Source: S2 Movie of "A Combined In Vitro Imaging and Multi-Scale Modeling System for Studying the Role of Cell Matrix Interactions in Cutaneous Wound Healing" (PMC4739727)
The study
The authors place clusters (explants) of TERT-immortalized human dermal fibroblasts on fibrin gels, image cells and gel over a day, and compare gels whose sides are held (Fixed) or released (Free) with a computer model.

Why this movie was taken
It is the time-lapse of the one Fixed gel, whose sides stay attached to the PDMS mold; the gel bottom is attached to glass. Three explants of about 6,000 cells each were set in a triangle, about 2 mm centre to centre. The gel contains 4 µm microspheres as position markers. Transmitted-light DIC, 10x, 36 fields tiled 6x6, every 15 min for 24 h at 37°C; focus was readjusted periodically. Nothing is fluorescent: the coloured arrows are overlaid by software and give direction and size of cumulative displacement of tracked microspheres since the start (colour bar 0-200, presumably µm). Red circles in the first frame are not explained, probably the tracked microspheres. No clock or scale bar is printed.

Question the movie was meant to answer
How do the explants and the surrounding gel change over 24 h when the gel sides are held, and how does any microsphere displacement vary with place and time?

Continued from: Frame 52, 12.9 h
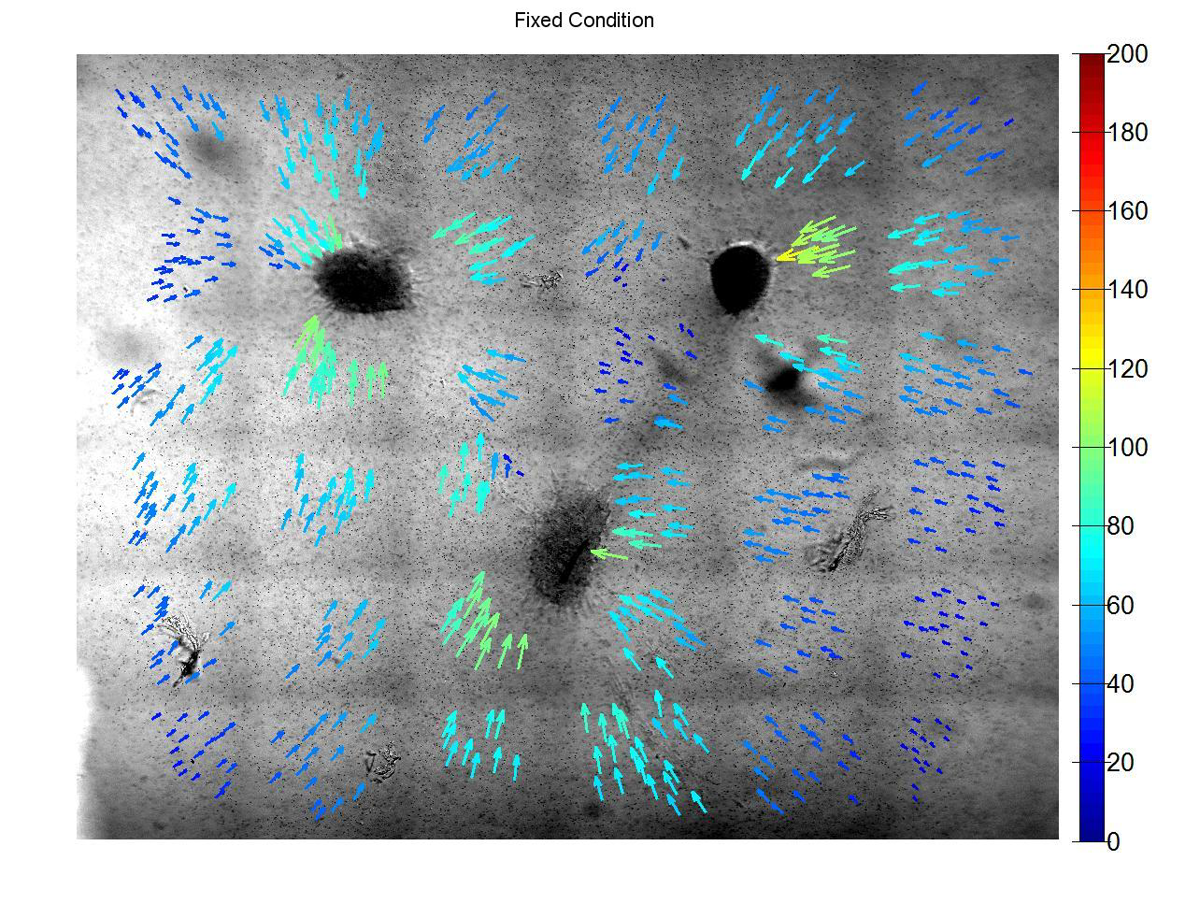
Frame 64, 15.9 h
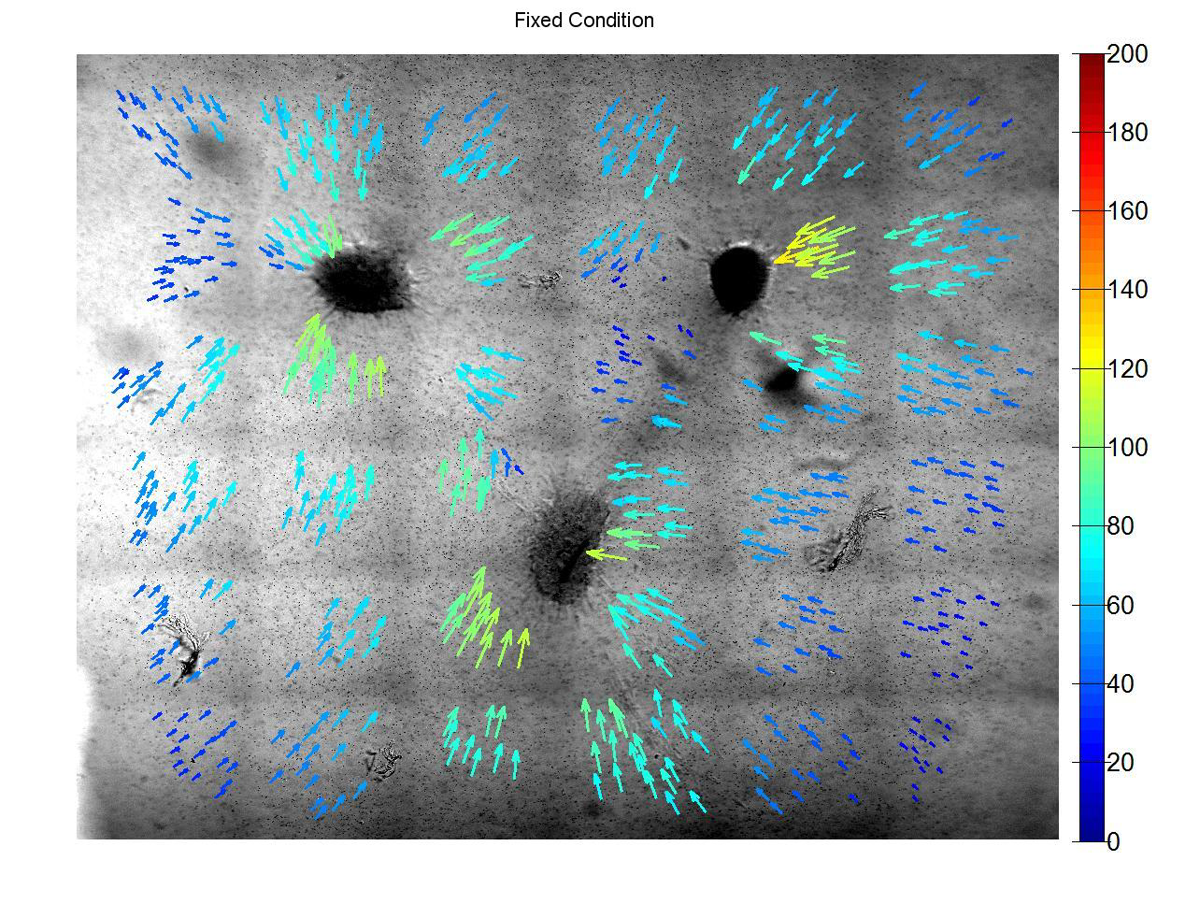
The fibroblasts still draw the fibrin inward, but the gain keeps shrinking. The most displaced beads outside the compact cluster creep to about 120-130, and those nearest the other two reach roughly 105-120, a rise of only about 5-15 in three hours. The rise is gradual, without steps or recoil, so the cells keep their grip as the anchored, probably stiffening network yields less to each increment of pull. Fading contractility could give the same curve.

The clusters are not slowing equally: beads flanking the elongated cluster gain at least as much as those outside the compact one, so its matrix is catching up. The elongated cluster itself is rounding up. It is now about 13% shorter than at the start, almost entirely because its outer end has drawn in, and appears slightly wider, as an aggregate under its own tension would be.

Its radial fringe looks bolder, with fine spikes that persist from frame to frame. Beads beside all three clusters are now blurred, so part of this look may come from focus, and protrusions cannot be told from aligned fibres. The far corner and the inner zones still barely move, and no cells visibly leave the clusters.

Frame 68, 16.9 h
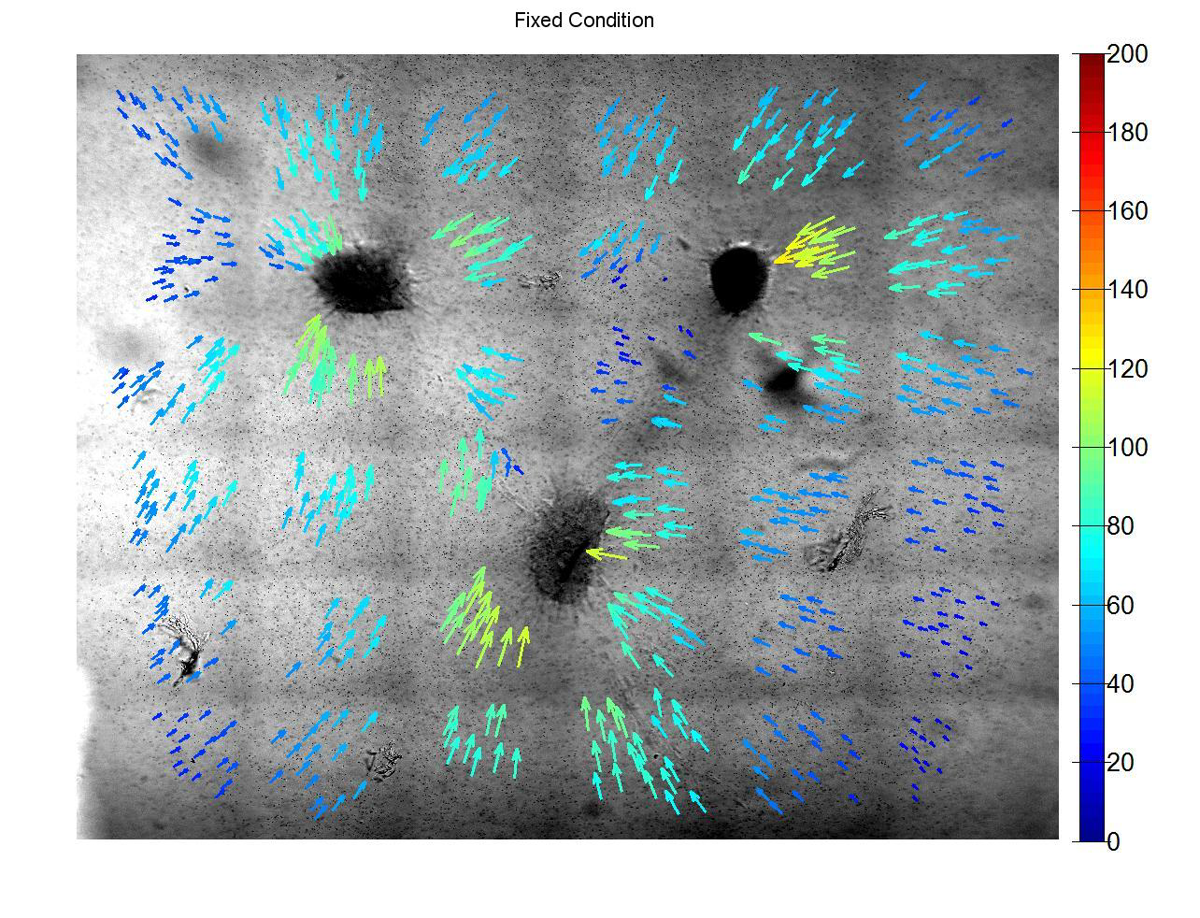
The fibroblasts hold the fibrin under sustained pull, with little further shortening of the matrix in this hour. Beads outside the compact cluster and beside the other two gain only about 1-4 on the scale, close to tracking resolution. They keep their directions without recoil, so grip is maintained. The progressive slow-down continues, but a true plateau cannot be called from one hour, and neither stiffening fibrin nor fading contractility can be singled out.

Fine radial strands around the elongated cluster persist through the hour. They point toward the broad cluster and outward into open gel as well as toward the compact cluster. Lines on several sides suggest that each cluster organizes its own surroundings, through cell protrusions, taut fibrin bundles or both, rather than only answering a neighbour's pull. They do not clearly lengthen, no continuous tract joins the clusters, and no cell visibly leaves.

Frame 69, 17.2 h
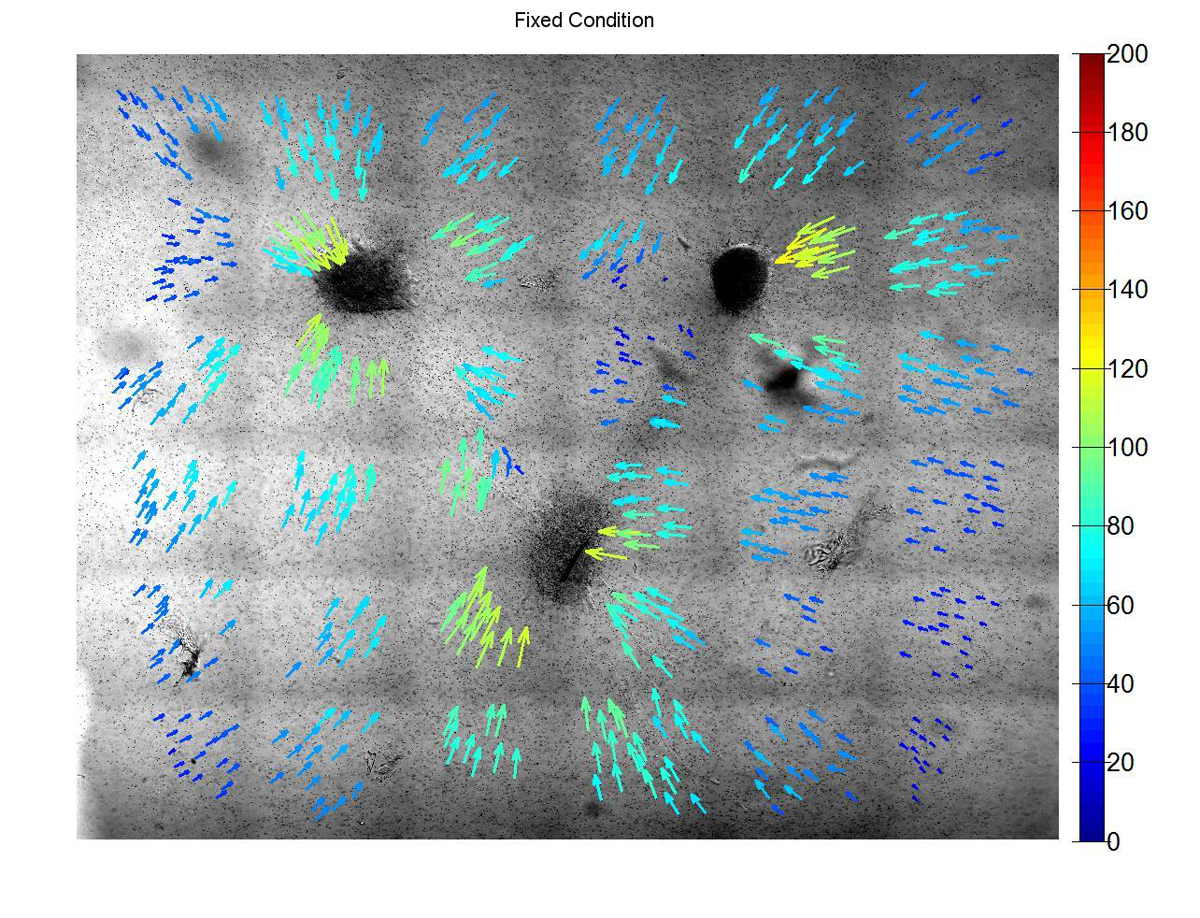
The fibroblasts keep their hold on the fibrin, and across the gel nothing measurable changes in these 15 minutes. Bead displacements outside the compact cluster stay near 110-125, directions hold, and the far corner is still barely moved.

A patch on the outer flank of the broad cluster appears to jump, with several markers now at about 110-120 instead of roughly 60-90, and one marker beside the elongated cluster does the same. The gel just outside the patch moves by only a few units and already stood near 85-95. Beads here had blurred for hours, and their markers had stalled near 75 while the gel around them kept moving; the whole field now snaps back into focus. The jump is therefore almost certainly the tracking catching up, not a sudden contraction. A very small slip among the innermost beads cannot be fully excluded.

The refocus also separates structures from blur. The broad dark fringes fade, so they were partly a focus effect, but fine lines remain beside the broad and elongated clusters. A thin straight strand, roughly 200 µm long, can now be seen running from the compact cluster outward into open gel. It could be a cell process or a taut fibrin bundle, and may have been there unseen.

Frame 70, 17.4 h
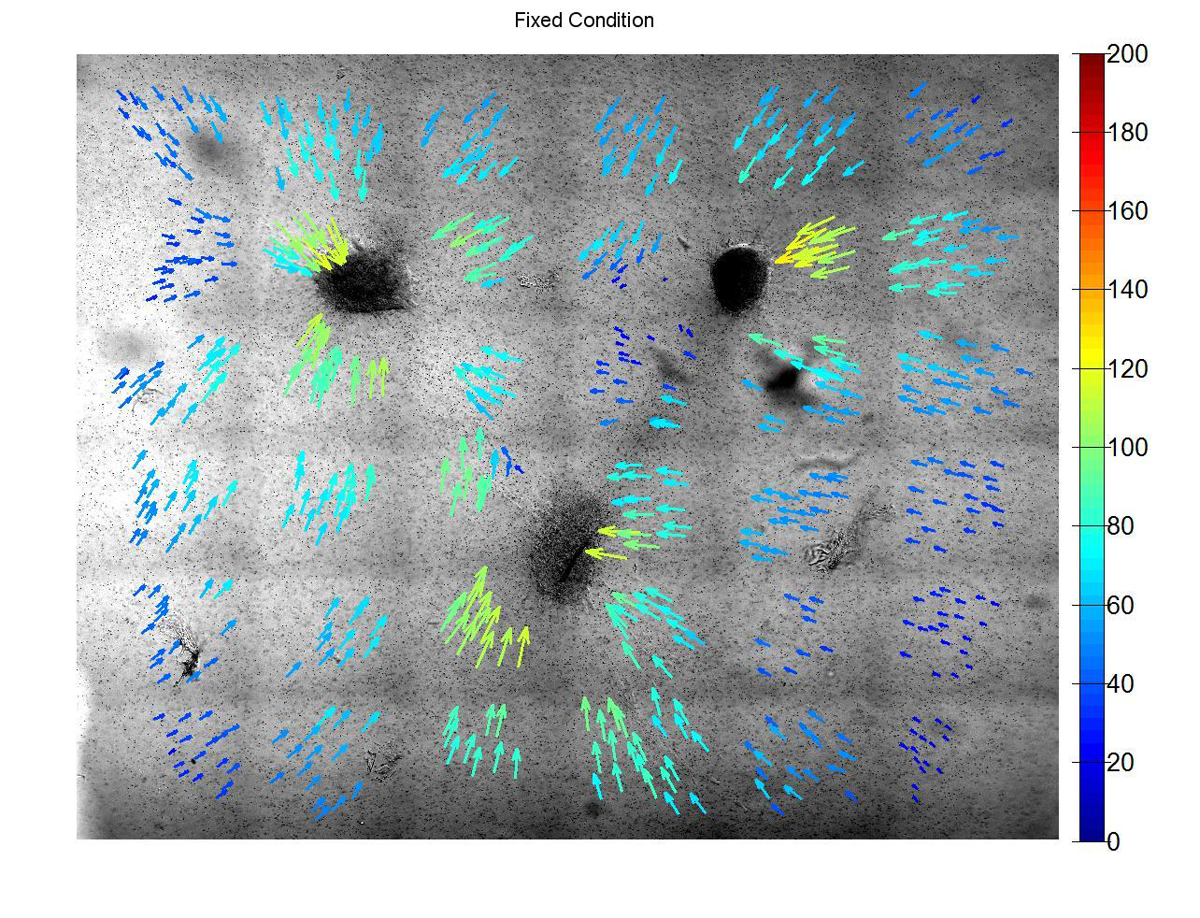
The fibroblasts keep the fibrin under a steady hold, and nothing clearly new happens in these 15 minutes. Beads beside the broad cluster and outside the compact one change by no more than a few units on the scale, mostly upward but close to tracking resolution. Directions hold, nothing recoils, and the far corner and inner zones stay nearly still. The contractile grip therefore persists, although displacement alone cannot show whether force is still rising.

The markers on the broad cluster's outer flank that jumped at 17.2 h stay near 110-120, while some immediate neighbours still read only about 65-75. Persistence rules out a one-frame flicker but does not show real movement, because a switch to different beads would also leave a lasting offset. The patch neither grows nor spreads, which gives no support to a progressing tear or slip of the matrix.

The clusters keep their outlines, and no cell visibly leaves them.

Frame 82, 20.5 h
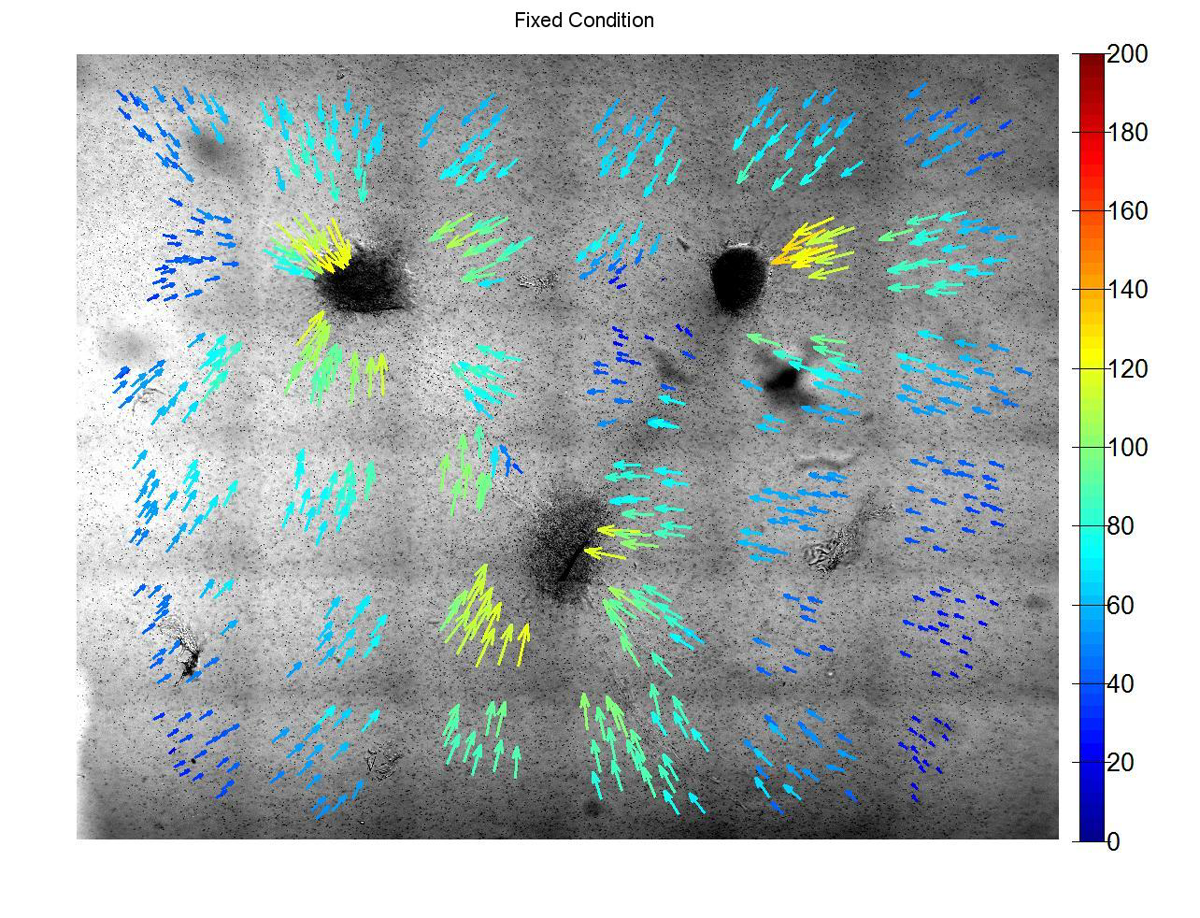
The fibroblasts are still drawing the fibrin inward, so the quiet hours around 17 h were not a true plateau. The gain is small and gradual: over three hours, beads nearest the compact cluster rise from about 110-125 to 115-135, and those beside the other two gain roughly 3-8. The pull has slowed to a creep of about 2 per hour without stopping or recoiling. Continued actomyosin contraction against a taut, anchored network would do this, as would slow plastic rearrangement of fibrin under constant force; displacement cannot separate them.

The patch on the broad cluster's outer flank rises only slowly, like the rest of the gel, as expected if its jump at 17.2 h was a tracking change rather than a progressing slip of the matrix. The far corner hardly moves, while fibrin midway between the compact and elongated clusters creeps about as much as gel elsewhere.

The thin strand from the compact cluster into open gel persists for the whole interval with its tip in much the same place. Fine radial lines beside the elongated and broad clusters also persist. Stability over three hours in sharp focus favours real structures, but they could be cell processes or fibrin bundles. No continuous tract or departing cells can be identified.

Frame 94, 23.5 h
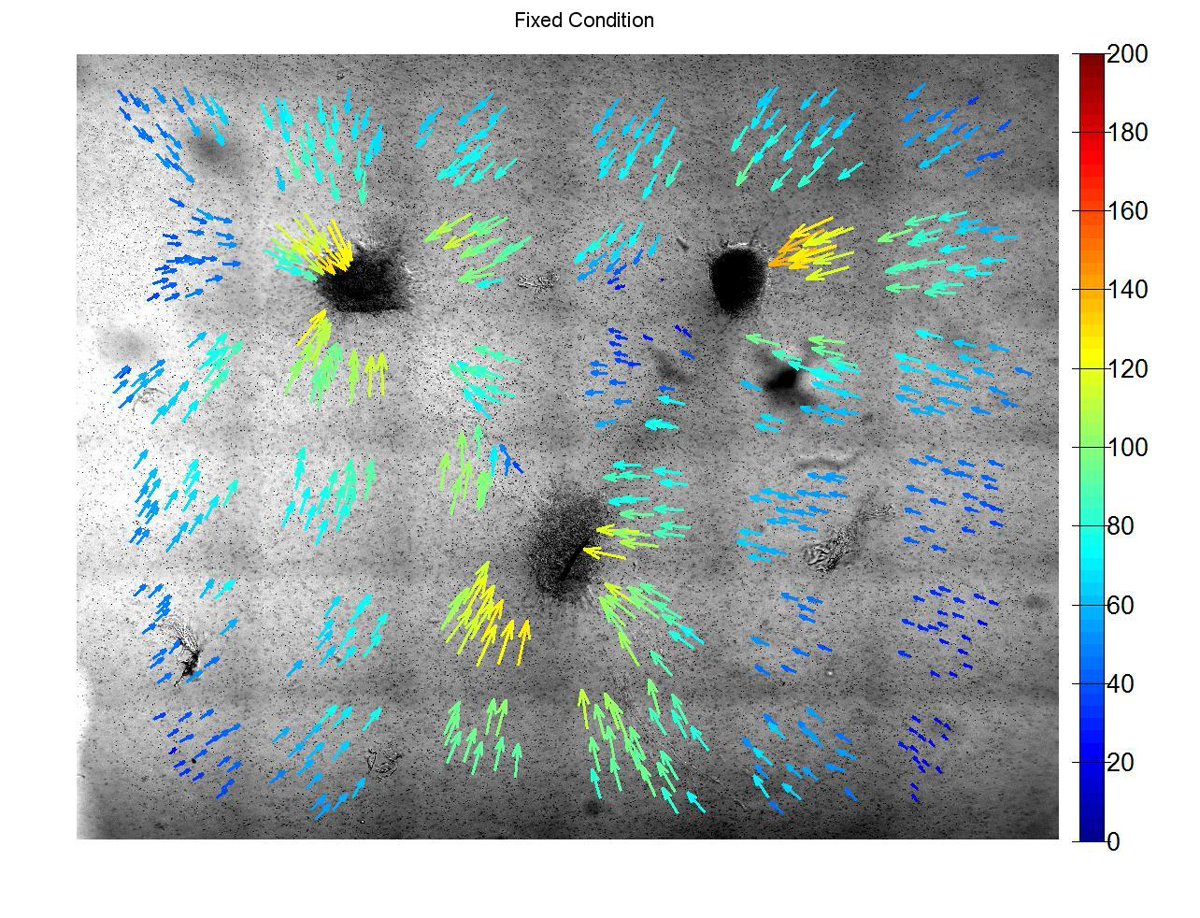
The fibroblasts are still creeping the fibrin inward near the end of the day, with no plateau or recoil. Over three hours, beads outside the compact cluster rise gradually from about 115-135 to 120-140, and those nearest the other two gain only a few units, reaching roughly 115-125. The far corner stays near 10-25, so the gradient persists. Sustained actomyosin pull against taut fibrin, or slow plastic yielding of the network, could each produce this creep.

Within the triangle, most beads between the broad and elongated clusters have moved about 75-100, largely toward the broad cluster, and only a few lag close to the elongated one. That suggests unequal pull across the triangle rather than balance. The least-moved fibrin remains against the compact cluster's inner side, at about 30.

The strand running outward from the compact cluster thickens and darkens at its base, while its far tip hardly advances. Cells may be moving out along it, or the matrix may be bundling; single cells cannot be resolved. Fine radial lines around the elongated cluster persist without clear lengthening, and no continuous tract joins the clusters.

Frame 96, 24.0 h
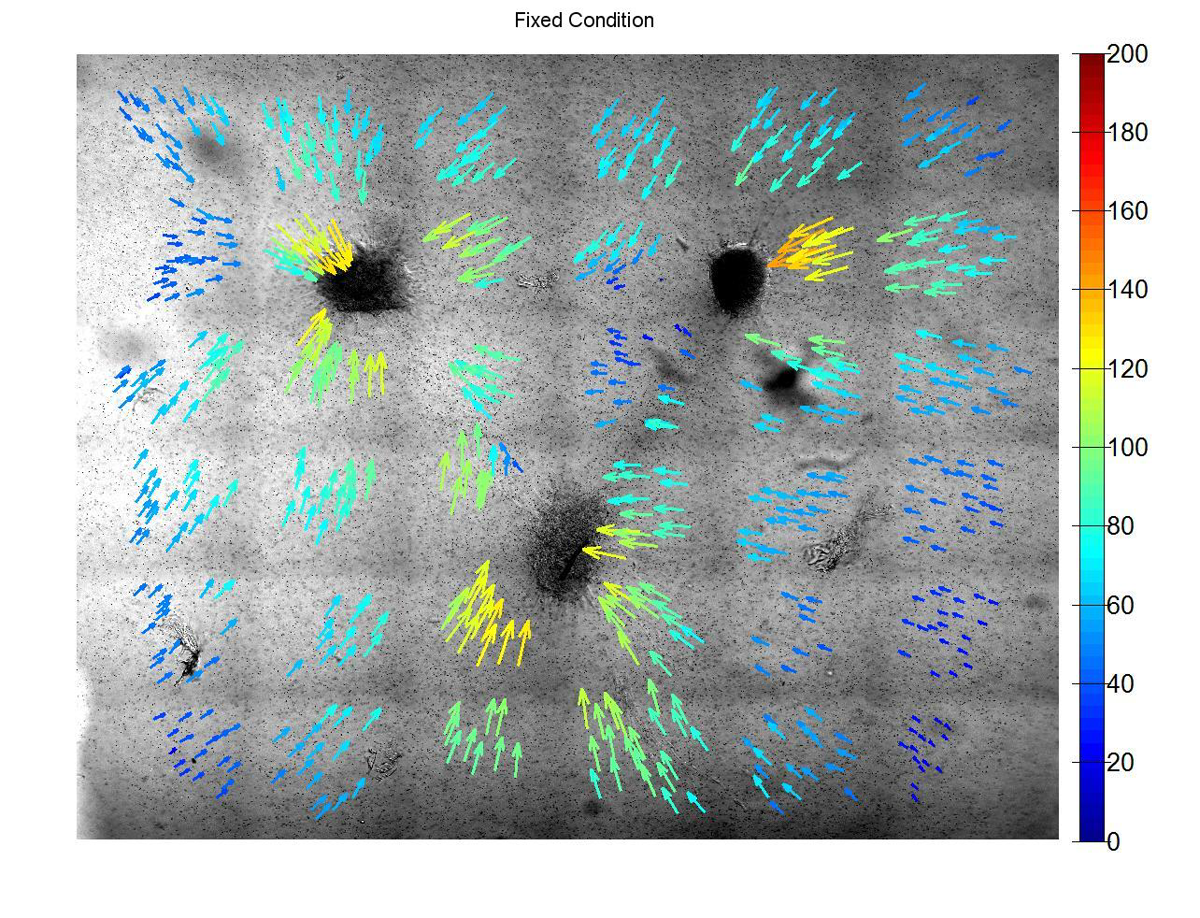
The fibroblasts end the day still holding the fibrin, with no more than about 2 on the scale of new shortening in this last half hour. Beads outside the compact cluster stay at about 120-140 and those nearest the other two at roughly 115-125, with changes within tracking error. Directions hold and nothing recoils, so grip persists, but half an hour is too short to tell a plateau from the slow creep seen before.

The cells' reach is long but uneven. Beads about a millimetre outward from the elongated cluster, away from the triangle, have moved about 80-110, while the far corner stays near 10-25. The pull therefore extends far in some directions, probably because contributions from several clusters add there, and fades steeply in others.

The elongated cluster ends about a fifth shorter and visibly rounder than it began, and the compact one covers nearly a fifth less area. The strand at the compact cluster, with its thickened base, is the best candidate for outgrowth, and radial lines remain around the other two. Over the day, strong matrix displacement developed without an identifiable cell leaving or a continuous tract forming between clusters.

